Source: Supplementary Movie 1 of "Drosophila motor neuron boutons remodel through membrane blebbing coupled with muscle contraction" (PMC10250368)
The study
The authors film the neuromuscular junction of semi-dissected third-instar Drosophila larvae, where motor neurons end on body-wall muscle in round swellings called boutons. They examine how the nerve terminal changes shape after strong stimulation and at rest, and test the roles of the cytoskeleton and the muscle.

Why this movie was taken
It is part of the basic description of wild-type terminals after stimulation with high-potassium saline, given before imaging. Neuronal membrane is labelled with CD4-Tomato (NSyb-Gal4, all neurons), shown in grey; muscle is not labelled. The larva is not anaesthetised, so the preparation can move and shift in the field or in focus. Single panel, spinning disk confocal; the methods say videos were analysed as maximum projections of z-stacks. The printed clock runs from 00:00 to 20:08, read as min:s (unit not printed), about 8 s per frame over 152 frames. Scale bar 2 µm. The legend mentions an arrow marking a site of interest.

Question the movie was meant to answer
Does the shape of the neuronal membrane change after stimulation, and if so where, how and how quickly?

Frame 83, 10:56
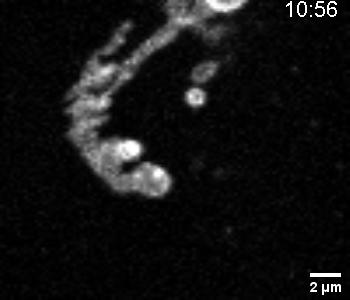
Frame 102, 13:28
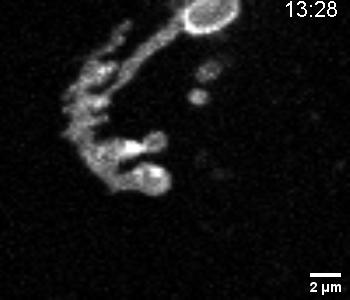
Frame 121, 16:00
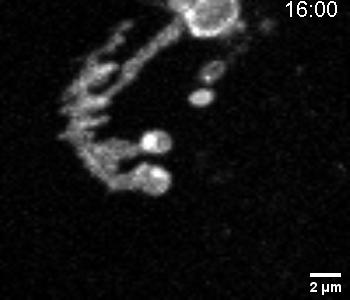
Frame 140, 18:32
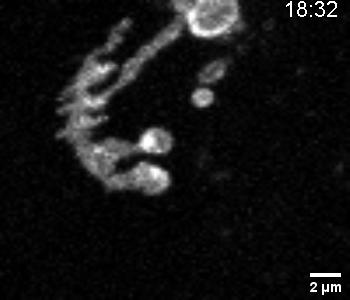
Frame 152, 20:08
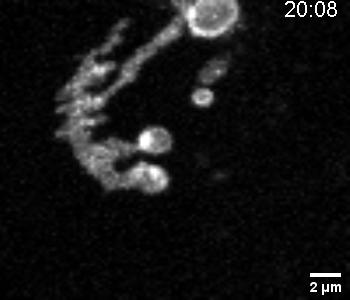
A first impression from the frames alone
Two-stage filling: the intense membrane mass may act as a plug in the neck and then pass through. Seen: when the bud appears, the previously rounded bright mass is drawn into a wedge pointing into the neck. It stays there about 2.5 min while bouton size is on plateau. It then crosses about 1.1 µm in roughly 24 s (15:12-15:36), leaving the knob dim, and the bouton widens modestly, from about 1.4 to 1.6-1.7 µm. At 15:28 a small bright granule remains just behind the neck. Inference: flow into the bud drags a bulky organelle or membrane mass into a narrow neck. There it could throttle flow and set the plateau, and its passage would allow the second widening. Motor transport and flow are both possible. The proposed plug role is my own idea.

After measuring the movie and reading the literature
Bright membrane clump slips into a new bouton
In one filmed nerve ending, a bright clump of membrane waits about three minutes at the entrance of a new swelling and then slips inside in about 24 seconds, but the swelling kept growing in area before and after, so there is no good evidence that the clump acts as a plug.

The test that would decide this, fluid entry filmed while the clump sits in the neck, cannot be run on these movies. What follows rests on one event.

As a new bouton buds from this motor nerve ending, a very bright clump of labelled membrane already sits where it emerges. It is drawn into a wedge aimed at the neck, stays nearly three minutes, then moves 1.08 µm in 24 s into the bouton. Signal lost on the parent side appears on the bouton side while a neighbouring bouton stays constant. The move is real.

The proposed meaning, that the clump plugs the neck and its passage releases a second expansion, is not supported. Maximum width does stall at about 1.45 µm and then rises, and by one measure most of the rise follows the crossing. But bouton area keeps growing throughout the supposed block, and growth does not accelerate at the crossing in any of four windows; in one it slows. Another fit places the start of widening before the crossing, right after the whole preparation shifts or contracts at 14:40. That disturbance is as good a trigger as unplugging.

Other movies mostly agree. In Movie 2 a saturated punctum stays at the base while the bud grows smoothly from 1.9 to 3.7 µm. In Movie 7 a large clump stays at the base while the second bud region doubles (Fig. 2e). So in two of five movies growth continues with a mass at the base. Movie 7 also holds a point against me: its first, dim bud fills with bright membrane over about 40 s, and a second bud starts just afterwards. The filled bud itself does not widen again, so this is not the proposed second widening, but a link between filling and renewed outgrowth is not excluded. An abrupt crossing recurred in none of five; Movie 3 could not be resolved.

The source paper mentions bright puncta at the base of new boutons and prints this event in Fig. 1a, clump outside, at the neck and inside, without comment in the passages I read. A reviewer warned that Tomato tags aggregate; a similar clump with CD4-GFP weakens that. The nearest outside paper I opened reports boutons first lacking and later acquiring vesicles.

Best reading: a membrane-rich passenger caught at the neck of a bleb and later moved in. Its identity and what moves it are untested.

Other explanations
1. Plug released, as proposed. For: wedge in the neck, width stall then rise, second expansion after filling in Movie 7. Against: area growth unchanged in 0 of 4 windows showing acceleration, sustained growth with a mass at the base in 2 of 5 movies. About 8%.
2. Contraction or shift at frames 111-112 triggers widening and crossing (a subtype of passenger). For: it comes 24-32 s before the crossing; legend mentions visible contraction. Against: one event, and indistinguishable from refocusing. About 35%.
3. Motor or actomyosin transport (also compatible with passenger). For: directed, distinct onset. Against: no cytoskeletal channel in this movie. About 25%.
4. The mass is a fluorescent-tag aggregate. For: reviewer's warning about Tomato. Against: a similar mass with CD4-GFP in Movie 7. About 25% for identity.
5. Imaging artefact. For: disturbance at 111-112, clipped pixels. Against: complementary signal exchange, stable neighbour, no field shift at 115-118. About 3%.

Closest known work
PMC10250368 (source; opened). Same: bright punctum at the base of new boutons, pressure-driven blebbing, and the very event in Fig. 1a. Differs: crossing, timing and relation to growth not described in the passages read.
PMC6709223 (Vasin et al. 2019; opened). Nearest outside paper. Same: new Drosophila boutons can be vesicle-filled or vesicle-free, and some initially vesicle-free ones later acquire the marker. Differs: vesicle marker, no single mass waiting at and crossing a neck, no plug.
PMC3989058 (bleb review; abstract only). Same: pressure-driven expansion. Differs: migrating cells.
What is left as new: the timed crossing of one membrane mass into one bouton, and its lack of effect on area growth. Searches for organelles obstructing necks found no match; limited search.

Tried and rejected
- My earlier statement that no other movie shows membrane entering a dim bud was wrong: closer inspection of Movie 7 shows gradual filling of its first bud. Corrected throughout.
- First width script clipped the bouton top; replaced by a check.
- Neck width: methods disagree; not used.
- Movie 2 width in checks failed; only a check is used, which agrees with the images in a check.
- Movie 3 timing: measurement locked to a fixed edge, and the crop missed the bouton; no result. Its filling rests on checks only.
- Movie 15: cytosolic mCherry fills a bouton through a thin neck, but no membrane mass is there, so it does not test the plug.
- Duplicated frames or field shift at the crossing: none.

